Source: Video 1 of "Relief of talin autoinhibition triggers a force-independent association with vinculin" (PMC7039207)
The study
The authors examine how the adhesion proteins talin and vinculin are activated and bind each other, and what part actomyosin force plays, using mutant proteins and live imaging of cultured cells.

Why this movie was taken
To follow adhesions containing active vinculin while cell tension is lowered. A mouse embryonic fibroblast lacking its own vinculin expresses GFP-vinT12, a constitutively active (open) full-length vinculin that marks adhesions, and RFP-LifeAct, which marks actin filaments. It is treated with Y-27632 (50 µM), an actomyosin inhibitor used to release tension. Time-lapse confocal, one image per minute for 1 h; the caption says imaging began 10 min after drug addition. The printed clock runs from 0 to 59 min. Panels, unlabelled and inferred from the colours, left to right: GFP-vinT12 (grey), RFP-LifeAct (grey), merge (vinculin green, actin magenta), and enlargements of the blue (top) and yellow (bottom) boxes. Scale bar 10 µm.

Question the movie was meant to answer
What happens to vinculin-containing adhesions and to actin, in each boxed region and across the cell, during treatment with Y-27632?

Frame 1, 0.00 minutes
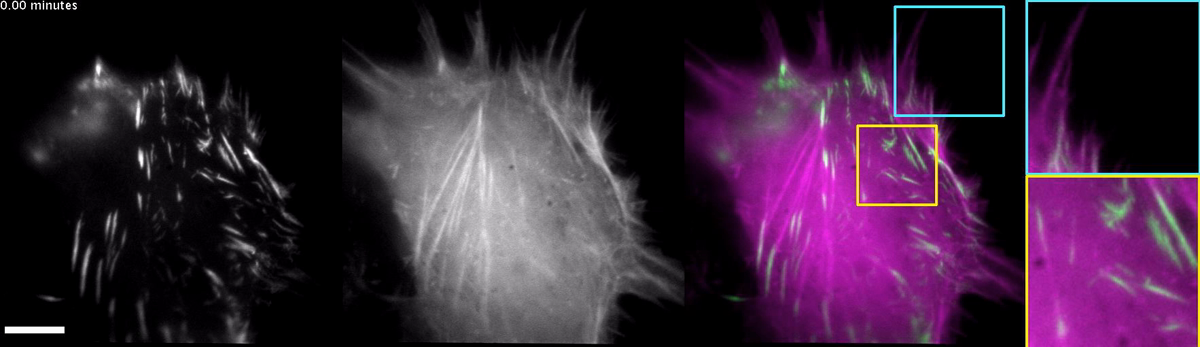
Fibroblasts grip the matrix through focal adhesions, where talin links integrins to actin and vinculin reinforces that link by binding both. Normally myosin II pulls on actin stress fibres, stretching talin to expose its vinculin-binding sites, while vinculin's own head-tail contact keeps it closed until it is recruited. The T12 mutations weaken that contact, so this cell, with no vinculin of its own, carries only a permanently open form. Y-27632 inhibits ROCK, which lowers myosin activity; the experiment asks whether adhesions built with open vinculin still need tension to persist.

The drug has already acted for about 10 min, so this is not an untreated baseline. Even so, GFP-vinT12 is concentrated in many slender, elongated adhesions, beneath the cell body as well as near its margin, the shape expected of adhesions that matured under directional pull. LifeAct shows a fan of actin bundles converging near the upper cell body and others along one flank, so actin bundling is not abolished, although these bundles need not still be contracting. In the yellow box, several adhesions sit in diffuse actin with few obvious cables. The blue box is mostly cell-free, bordered by actin-rich spikes with vinculin at their bases, giving room to see any new protrusion.

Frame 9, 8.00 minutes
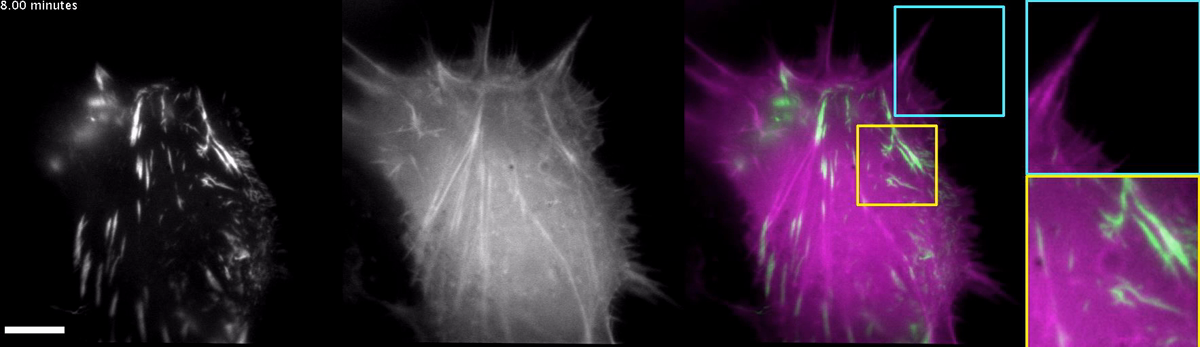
The cell is losing contractile actin along the right flank while most of its interior adhesions hold, as if open vinculin has partly uncoupled adhesion persistence from tension. The margin first withdraws by 2-3 µm over about 6 min. Its bright actin cable shifts inward with it, fading and splaying, and the long vinculin adhesion beneath the cable slides along. Adhesions at the bases of the marginal spikes mostly vanish by about 5 min, including those entering the blue box, and lower on the flank fine, curved, poorly aligned streaks take their place. That fits release of a directional pull, with elastic recoil or leftover contraction carrying the edge inward.

In the yellow box, vinculin remains strong. The two larger adhesions draw together, and the sliding flank adhesion joins them at about 6 min, so regrouping of existing adhesions explains part of their added brightness, perhaps with fresh recruitment. Below them, two slender adhesions join end to end and start to curl. The central actin fan changes little, so bundled actin has not vanished with ROCK inhibition.

In the blue box, a thin, spiky actin sheet then advances from the cell edge beside a persisting long spike. Lowered myosin tension often favours such Arp2/3-driven spreading, though the driver is not visible here. The new sheet carries little vinculin.

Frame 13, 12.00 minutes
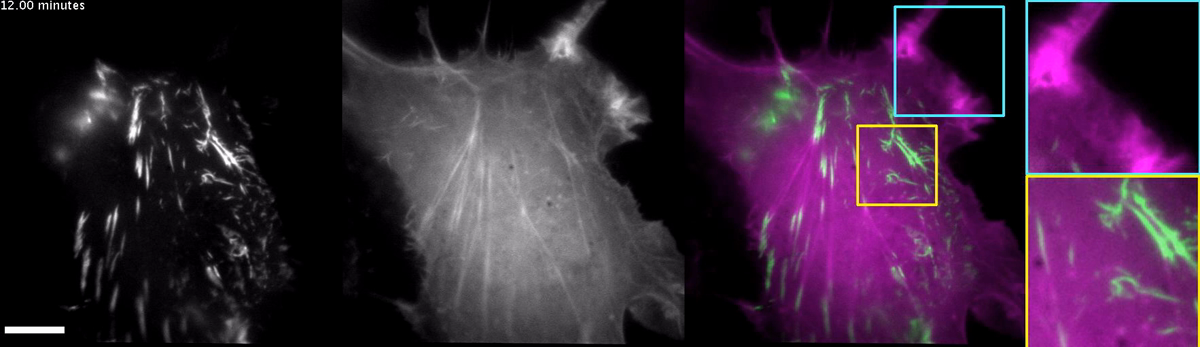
The cell has switched its right-hand edge from a spiky margin to active spreading and ruffling, while its larger vinculin adhesions stay almost still. Within about two minutes, spikes along the flank give way to broad, smooth-edged lobes. In the blue box the sheet keeps advancing, and LifeAct then flares in two places: first at its outer corner, then at the base of the long spike. These dense, rapidly changing patches look like ruffles, though folding and thickness may add to their brightness. In other fibroblasts, lamellipodia and ruffles depend on Rac (PMC3817791), and ROCK inhibition can favour Rac-driven branched actin assembly, a probable cause here too.

The sheet has gained almost no vinculin, so protrusion is running ahead of visible vinculin-rich adhesion assembly. Behind it, along the old flank, short separate streaks sharpen out of the fine meshwork and their total area grows by about a third, so small adhesions are re-forming where the large ones were lost.

In the yellow box, the large paired adhesions keep their place and brightness, while the smaller one below curls further into a hook. Open vinculin therefore stays clustered as alignment loosens. The actin fan is hardly changed, so residual tension cannot be excluded.

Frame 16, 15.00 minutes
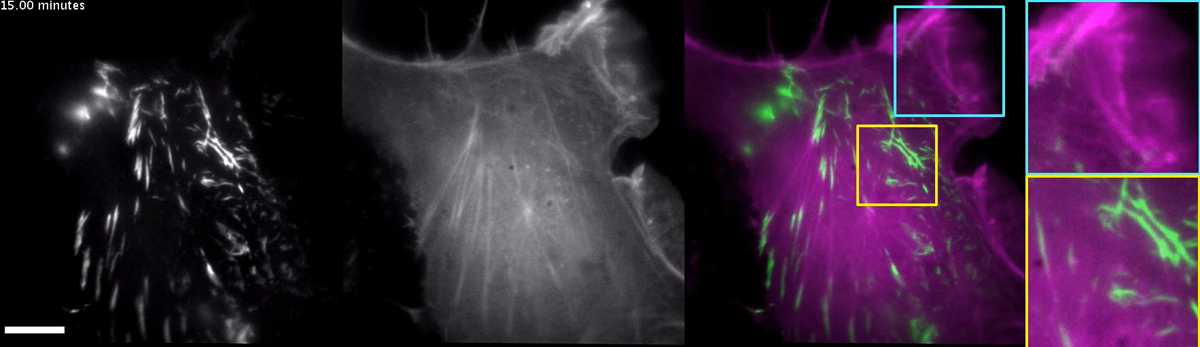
The cell's upper right corner is now spreading quickly. In the blue box, the sheet's front moves out by roughly 2-3 µm per minute and fills most of the open space. Curved actin ridges near the former margin also shift outward as new ones appear, which suits ruffles better than contractile arcs drawn inward. A second smooth lobe expands lower on the flank and its rim thickens or folds. Faint vinculin appears beside the long spike's base and under the outer ruffle, either as early adhesion assembly or soluble protein in thicker cytoplasm.

Behind these fronts, cable loss continues: the bundle linking an upper spike to the apex of the actin fan disappears, yet the adhesions there remain. The fan persists, so some load may too.

In the yellow box, the large pair barely changes, while the hooked adhesion's loop closes into a compact head that keeps its thin tail. Small vinculin streaks along the old right flank also hold their number and brightness. Over these minutes, open vinculin is kept in small clusters as well as large ones, even as their shapes change.

On the opposite side, the blurred upper left part of the cell starts to draw in, and the hazy vinculin there gathers into brighter spots.

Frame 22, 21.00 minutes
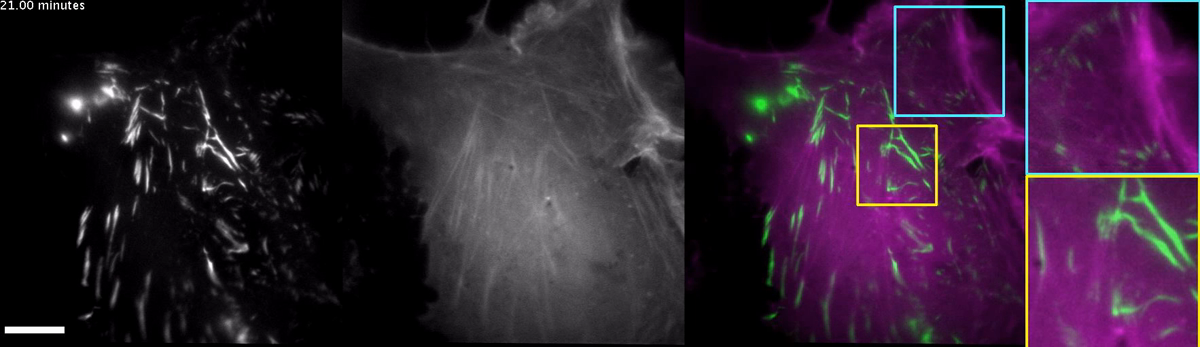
The spreading edge is now anchoring itself. Small, separate vinculin adhesions appear in the new lamella, first near its old upper margin and the lower part of the blue box, then in growing numbers by 19-21 min. They stay put while the actin ridge creeps outward, so the faint vinculin noted earlier was, at least in part, adhesion assembly rather than thick cytoplasm. These adhesions remain short. In other cells, nascent adhesions lengthen along an actin bundle while some myosin-driven actin flow remains (PMC3726642); low myosin activity, lack of bundles or simple youth could explain their size.

The upper and lower lobes spread toward each other and nearly close the notch between them, while a brief ruffle flares and subsides at the top margin. Protrusive actin therefore stays active as the central fan fades further.

The opposite margin retreats at the same time: the upper left edge pulls back by about 5 µm, and the vinculin haze there condenses into a bright body without clear LifeAct enrichment.

In the yellow box, the large pair parts along its length but stays joined near its outer ends, and a short bridge links one strand to the stalk of a tufted adhesion. An actin bundle sharpens just below that tuft. The hook shrinks to a compact, L-shaped remnant with a curved tail. Open vinculin is being rearranged here more than released.

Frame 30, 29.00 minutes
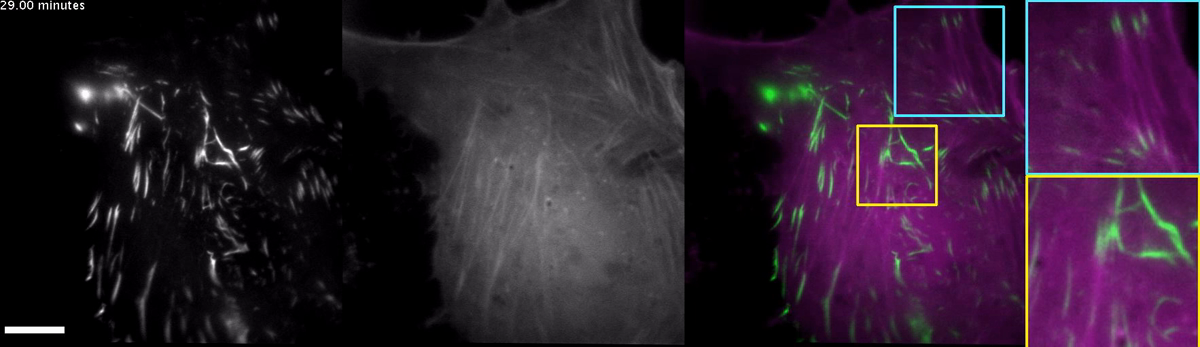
The new lamella is shifting from ruffling to building ordered actin-adhesion units. In the blue box, the dense actin ridge at the edge subsides by about 25 min, and straight, roughly parallel bundles sharpen in its place. Vinculin adhesions at the lower end of these bundles then lengthen, brighten and align with them, most clearly at 28-29 min, while those at the top of the box stay compact. Along the right flank below the notch, actin bundles and a row of parallel vinculin streaks form together, roughly doubling the adhesion area there. Scattered adhesions near the old margin, away from the bundles, mostly fade. Bundles probably template this growth by crosslinking or by residual or recovering myosin pull; alignment alone cannot separate these.

The ruffle at the notch flares near 25 min, then settles as the lobes almost merge. The central fan has stopped fading.

In the yellow box, one strand of the large pair bends down and swings away from its partner while their outer ends stay joined, opening a triangle with the tufted adhesion. The actin bundle below that tuft is now distinct. The hook's remnant thins into faint arcs and streaks.

On the left, the margin retreats about another 5 µm and marginal adhesions slide inward with it, while interior ones stay fixed. Some pull, contractile or elastic, therefore still acts on adhesions.

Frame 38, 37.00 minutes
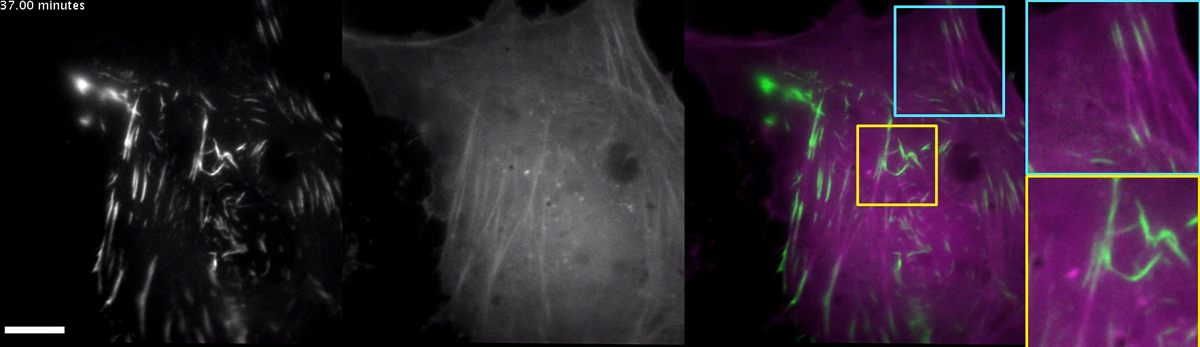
The cell is sorting its adhesions by their link to bundled actin. In the blue box, the adhesions at the upper ends of the bundles lengthen inward along them, the middle one to about 4 µm, most clearly after 33 min, while the lower pair persists at the opposite end. Most scattered adhesions away from the bundles fade. The parallel streaks down the right flank become fewer but longer. Bundles probably favour adhesion growth as templates, perhaps under residual or recovering load, but one transverse adhesion persists off-bundle, so open vinculin does not strictly need that alignment.

In the yellow box, the triangle opens at its top around 33 min. The tufted adhesion and its stalk draw out into one straight strand along the new actin bundle, while the neighbouring strand of the old pair shortens and kinks into a zigzag, still bright. That looks more like slack collapsing a connected structure than release of vinculin. The hook's last arcs are nearly gone.

The spreading lobes have closed around the notch, leaving a rounded, dim patch that keeps about half the surrounding LifeAct signal, probably a small gap or very thin cytoplasm. Ruffling has largely quietened. The upper margin now withdraws by about 2 µm into a concave arc, and left marginal adhesions keep sliding inward and line up along the edge, so some tension or elastic recoil remains.

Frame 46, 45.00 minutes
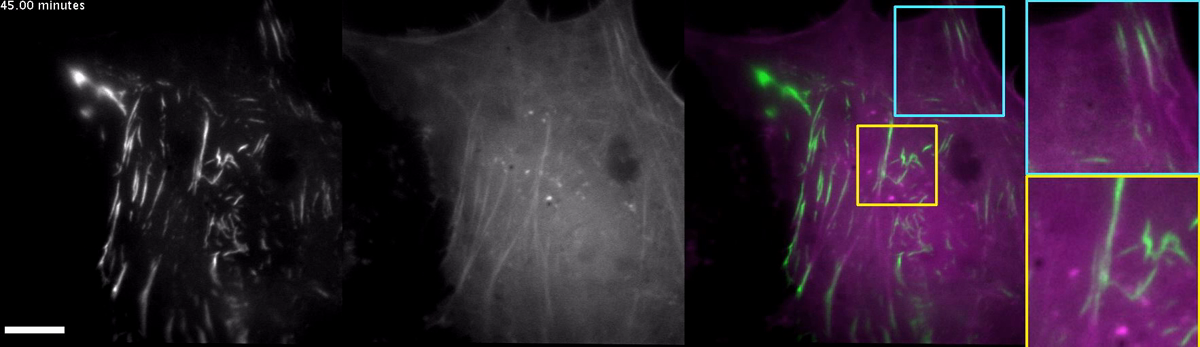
The actin-adhesion units built in the new lamella are coming apart, so most of the order gained earlier was temporary. In the blue box, the bundles spanning the upper and lower adhesions are straight at 37 min, become wavy and kinked by about 40-41 min, then largely fade. The lower vinculin pair dims and shrinks, and the left upper adhesion weakens, but its right-hand neighbour brightens and lengthens from about 4 to 6-7 µm. Buckling suggests slack or lost crosslinking, which argues against sustained recovery of myosin pull here. Vinculin streaks down the right flank also dim while many older adhesions stay bright, so bleaching alone is unlikely.

In the yellow box, the strand on the actin bundle stays straight and bright, and LifeAct along it strengthens. The zigzag folds more tightly and starts to dim, and the arc joining the two thins and shortens. Open vinculin thus persists both on and off obvious bundles, but keeps a straight shape only where actin supports it.

LifeAct puncta become more conspicuous mid-cell, possibly vesicle-associated actin; their identity is uncertain. At the upper left, the bright vinculin body has drifted toward the upper margin and is now joined to the nearest adhesions by a tail.

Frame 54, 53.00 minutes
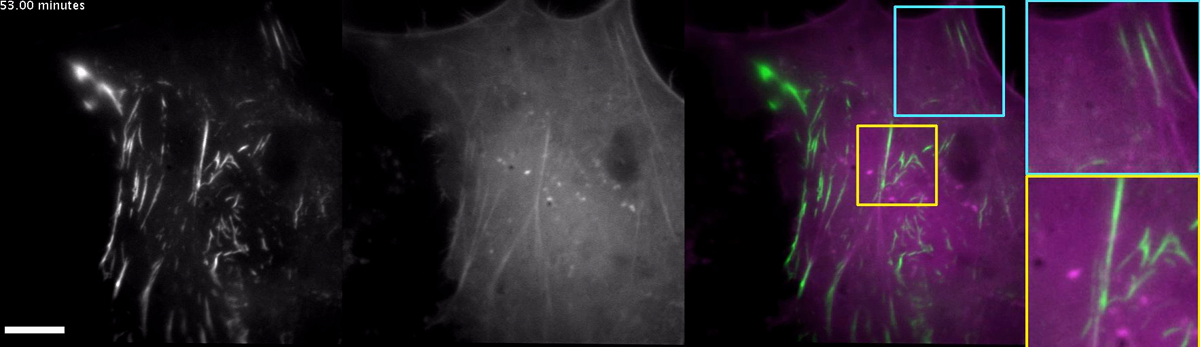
The cell has settled into slow remodelling, and vinculin now holds best where it lies on a straight actin bundle. In the blue box, the lower adhesion pair shrinks to faint specks, and the transverse adhesion bends into a thin arc. The upper left adhesion weakens, yet the middle one reaches nearly 8 µm and stays straight. Most of the wavy bundles disappear, but one thin bundle pulls straight and runs from the inner end of that adhesion far down the flank. It is the only obvious bundle left there, so actin support may explain why this adhesion outlives its neighbours. The margin beside it is smooth, inward-curved and lined with actin. In other cells, such arcs span fixed anchor points under residual cortical or membrane tension, so low tension here need not mean none.

In the yellow box, the strand on the actin bundle stays straight and bright. The zigzag stops tightening and loosens into more open, straighter segments while dimming slowly, and its link to the strand changes from a curved arc to a kinked line. The folding was therefore not a one-way collapse; weak local pull or relaxation of a flexible vinculin-rich scaffold could reopen it. The central fan loses more side bundles, but most older adhesions remain.

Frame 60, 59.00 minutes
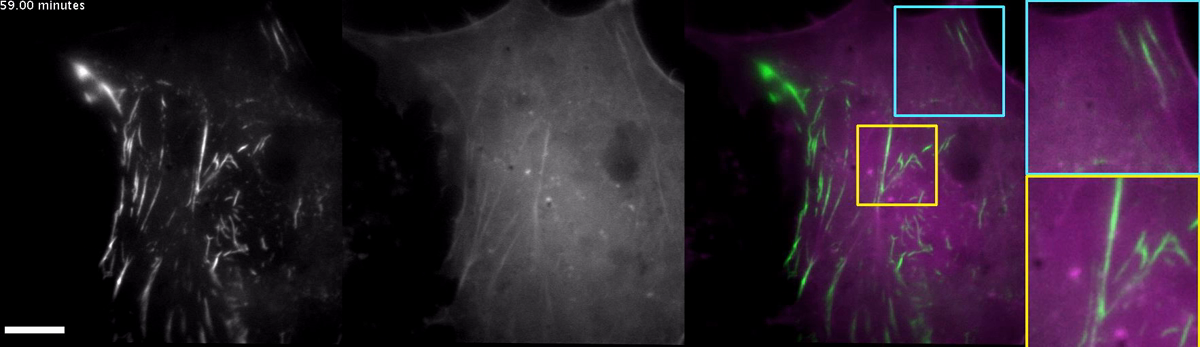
The cell ends close to a standstill, with open vinculin still clustered while actin order declines slowly. In the blue box, the thin bundle leading from the middle upper adhesion dims by roughly half but remains straight and continuous enough to follow, and the adhesion it meets keeps its length of nearly 8 µm. The upper left adhesion, with no such bundle, goes on weakening, and the transverse adhesion shrinks to a short remnant.

In the yellow box, the straight strand on its actin bundle is as bright as half an hour ago. The zigzag is still present but has lost about 40% of its vinculin signal since 29 min, while the kinked link between them straightens. This is consistent with a flexible, connected scaffold that loses vinculin slowly where no bundle supports it.

Over the hour, most large interior adhesions deformed and survived, while marginal adhesions were lost or slid inward and many newly built ones turned over. Open vinculin probably stabilises its talin-bound complexes when tension is low: in other vinculin-null fibroblasts, wild-type vinculin left adhesions under this drug while T12 stayed, and that needed strong talin binding (PMC3580286). This movie has no such control, and the surviving bundles and moving margins leave residual tension possible.

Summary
Focal adhesions connect integrins to actin through talin, reinforced by vinculin. Y-27632 blocks ROCK, lowering myosin pull, while this cell's only vinculin is the permanently open T12 form. At 0 min, already about 10 min into treatment, slender adhesions and a central actin fan are present.

By 6-8 min, the right flank withdraws 2-3 µm and loses its cable; its marginal adhesions vanish, slide inward or lose alignment. From about 9 min, spikes give way to ruffling, spreading lobes that fill the upper right corner by about 21 min, with new vinculin adhesions forming behind the edge. Meanwhile the left margin retreats by roughly 9-14 µm between 12 and 51 min, drawing its marginal adhesions inward. From 25 to 37 min, parallel bundles form in the new lamella and adhesions lengthen along them. By 45 min most of those bundles have buckled and faded, and several adhesions have shrunk.

Large interior adhesions deform instead. In the yellow box, a pair opens into a triangle by 29 min and then folds into a dimming zigzag, while a neighbouring tufted adhesion draws out into a straight strand along a new actin bundle. The fan fades until about 24 min, then keeps a few bundles to the end.

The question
The movie answers this partly. Across the cell, many actin bundles are lost while many interior vinculin adhesions persist (0 against 59 min). In the yellow box, the large adhesions bend, join and fold but remain (12, 29, 45 and 59 min); the strand on actin stays bright, the zigzag loses about 40% of its signal after 29 min, and the small hooked adhesion is lost. In the blue box, a sheet with little vinculin spreads (12 min), builds aligned bundles and adhesions (29 min), then loses most of both (45-59 min). The best-preserved upper adhesion lies on the one straight bundle that is left.

Open vinculin therefore probably stabilises clusters at low tension, without preserving every adhesion. In other vinculin-null fibroblasts, T12 stayed in adhesions under this drug while wild-type vinculin left (PMC3580286). This movie lacks an untreated baseline, wild-type vinculin and a force measurement, and its sliding adhesions and concave margins suggest some tension, so neither T12 dependence nor complete tension loss is shown.

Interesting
1. Mature adhesions bend, join and fold without dispersing. They may form a flexible vinculin-talin-actin scaffold that has partly let go of the matrix. The shape changes are clear; the detachment is a guess. Imaging integrin and talin with T12 by TIRF, plus FRAP, would test it.

2. New adhesions lengthen along bundles during ROCK inhibition, and those that keep a straight bundle keep their vinculin best. In other cells, actin bundles template adhesion growth, and a crosslinker or formin can stabilise adhesions at low tension (PMC3726642); residual myosin pull could also contribute. I am moderately confident in the association but not its cause. Traction microscopy, with added blebbistatin or formin inhibition, could separate these.

3. A hazy vinculin patch at the upper left condenses into a bright body by about 18-21 min as that margin retreats, then drifts about 6 µm toward the upper margin and gains a tail by 45 min, without clear LifeAct enrichment. It could be an actin-poor vinculin assembly, an overexpression aggregate or out-of-focus material. I am confident it brightens and moves, but not what it is. Z-stacks, talin and integrin staining, and low-expressing cells would help.

